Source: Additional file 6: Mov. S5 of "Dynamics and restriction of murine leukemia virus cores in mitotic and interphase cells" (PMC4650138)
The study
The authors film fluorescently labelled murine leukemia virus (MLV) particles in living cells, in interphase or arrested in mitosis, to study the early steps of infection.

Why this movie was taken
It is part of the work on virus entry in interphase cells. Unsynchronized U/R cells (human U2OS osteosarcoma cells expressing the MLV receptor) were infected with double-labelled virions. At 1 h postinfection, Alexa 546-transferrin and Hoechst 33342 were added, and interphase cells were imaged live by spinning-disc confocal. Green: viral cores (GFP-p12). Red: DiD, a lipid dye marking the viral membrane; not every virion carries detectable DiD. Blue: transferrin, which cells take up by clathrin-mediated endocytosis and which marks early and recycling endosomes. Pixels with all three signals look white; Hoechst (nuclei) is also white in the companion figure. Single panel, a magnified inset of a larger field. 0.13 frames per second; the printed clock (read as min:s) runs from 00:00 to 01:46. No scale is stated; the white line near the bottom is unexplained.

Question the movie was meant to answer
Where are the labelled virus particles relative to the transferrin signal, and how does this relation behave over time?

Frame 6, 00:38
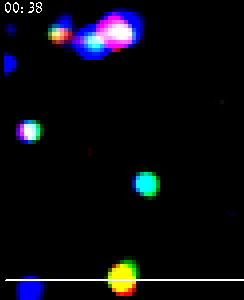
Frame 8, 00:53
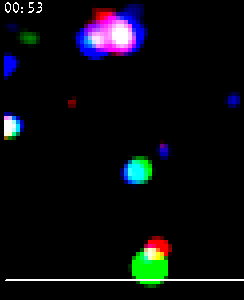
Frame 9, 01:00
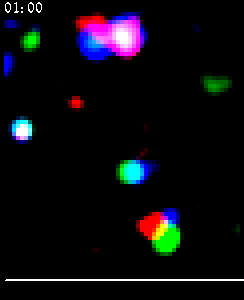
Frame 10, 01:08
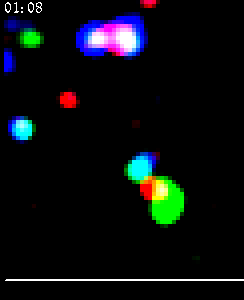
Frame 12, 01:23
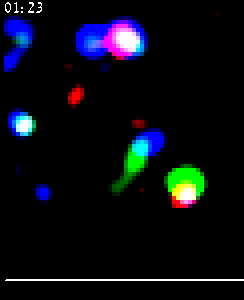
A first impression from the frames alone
A virus particle gains transferrin just before its first long run. Seen: core and DiD stay nearly in place without transferrin through 00:38. A small transferrin spot appears where they overlap at 00:45, the first step of about one core diameter follows by 00:53, and transferrin is present in every later frame. The earlier transferrin endosome beside it is moving away at 00:45, so it is not obviously the donor. Known: early endosomes are carried by microtubule motors. Inference: an endosome captured the particle, or fused with its vesicle, and then supplied transport. Transferrin shrinks at 01:08, and this is one particle, so coincidence is possible.

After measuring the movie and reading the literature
Virus brightens, gains transferrin, then moves
One virus particle shows an endosome marker about one frame before its first long move, but its core signal had jumped about five-fold two frames before that, and the only other core seen to gain the marker did not run, so the marker cannot be said to have set the particle moving.

What the causal claim needs first: several gains aligned to runs, and unclipped depth data. Neither is available, and the one extra case in this movie goes against it. The top-left core comes to overlap transferrin from 01:23 and does not run, so 1 of 2 apparent gains was followed by a run.

The sequence itself is in the pixels, for one particle. A murine leukemia virus core with DiD shows no transferrin of its own through 00:38. A speck of 8 native pixels appears at 00:45, grows over two frames and stays with it. Core steps are at most 0.53 µm up to frame 7, then 1.35, 1.35 and 1.43 µm; transferrin and core steps agree (r=0.87), although a random spot of that size touches blue in 13% of frames. Bleed-through is excluded: at frames 5-6 core and DiD are saturated and blue is zero.

The missing piece comes earlier. Between 00:22 and 00:30 the core signal rises about five-fold, and DiD reaches about 3.7-fold by 00:45, while two other measured particles are flat. The jump holds at every threshold, and no second core is visible nearby. So the object that runs is not optically the same as the one that rested. Either it rose into the single confocal slice, or another virus-carrying vesicle joined it from a different depth. Transferrin, the weakest signal, crosses the display floor last and falls four-fold again at 01:08. With background clipped to zero, its prior absence is not established.

Evidence against this reading: blue is exactly zero at frames 5-6 beside a bright core. In Mov. S1 a two-fold or greater rise occurs in only about 1% of resting windows and precedes 1 of 16 run onsets, 0 of 4 with DiD. Such jumps are uncommon, so a plain focus change is not an easy default; joining is equally likely.

Transferrin also does not suffice for a run. The left particle carries it throughout and mostly stays put; the middle one only drifts for about ten frames. In Mov. S2 a double-labelled particle rests, then runs at unchanged core size.

The paper reports persistent triple co-localisation and saltatory microtubule movement; its Fig. S1 shows a later frame of this scene. Retrovirus particles gaining an early-endosome marker are published. Chikungunya runs preceded Rab5 in 9 of 10 tracks. Transferrin enters static and dynamic endosomes alike.

Verdict: observation confirmed (n=1); interpretation undecided. Focus change or joining about 60%, a true gain about 30%, gain causing the run about 7%.

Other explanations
1. True gain of transferrin by fusion with or capture by an early endosome, without needing the frame-5 change (about 30%). For: zero blue at frames 5-6 beside a bright core, then a rising, co-moving signal; a speck passed about 1.05 µm away at frame 4. Against: gradual, near threshold, preceded by the core jump, no donor seen touching the core.
2. Gain that CAUSES the run (about 7%, a subset of 1). For: 1 particle, long step within one frame. Against: 1 of 2 gains in this movie had no run (top-left core; that core is dim, had lost its DiD by then and is followed only to the movie's end). The left particle carries transferrin throughout and mostly stays put, with one excursion at frame 8; the middle one carries it from frame 1 and only drifts for about ten frames. Rest-then-run occurs anyway.
3. Unrelated endosome passing or merely touching (about 8%). Against: eight frames of co-motion.
4. Bleed-through (under 2%). Against: in frames 5-6 both core and DiD are saturated and blue is zero; a saturated DiD-only spot at frame 2 has almost no blue (2 native px, peak 63).
5. Colour offsets from sequential exposure: real but minor. Blue follows core by about 0.36 frame (r=0.61) in the target; DiD leads in the direction of travel in Mov. S2. Explains offsets, not the appearance.

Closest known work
Nearest: PMC4065388 (opened). Avian retrovirus (ASLV-A) particles acquire Rab5 by merger with an existing endosome or gradually; abrupt in 15/22 and 9/18 fusing particles. Same: a retrovirus particle gains an early-endosome marker live. Differs: other virus and marker, many particles, no alignment to run onset in the passages read. It also attributes gradual signal loss to deviation from the focal plane. Left as new here: only the one-frame timing in one MLV particle, with cause untested.
PMC7413472 (opened): chikungunya particles sit still then make a fast microtubule-dependent run; in 9 of 10 tracks the run came just BEFORE Rab5 co-localisation. Same: rest, run and marker timing. Differs: opposite order, Rab5 not transferrin.
PMC2592694 (opened): dengue enters Rab5 endosomes; transferrin enters static and dynamic early endosomes non-selectively, so its gain does not by itself imply transport.
PMC6256031 (opened): reovirus passes from actin- to microtubule-dependent transport and early to late endosomes; no lag measured in the passages read.

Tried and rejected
The line hiding an earlier blue spot: only rows 279-280, rejected. Repeated frames: none. Field-wide focus change at frame 5: neighbours flat, rejected. Bleed-through: rejected from frames 5-6. Chance overlap: not rejected for one frame (13%), rejected for the co-moving series. First run-onset tracker in Mov. S1 retained zero onsets; a frame-by-frame tracker found 16 and replaces it. That the frame-5 jump is a common prelude to runs: rejected, 1 of 16. FYVE movie S4 only viewed, not measured.

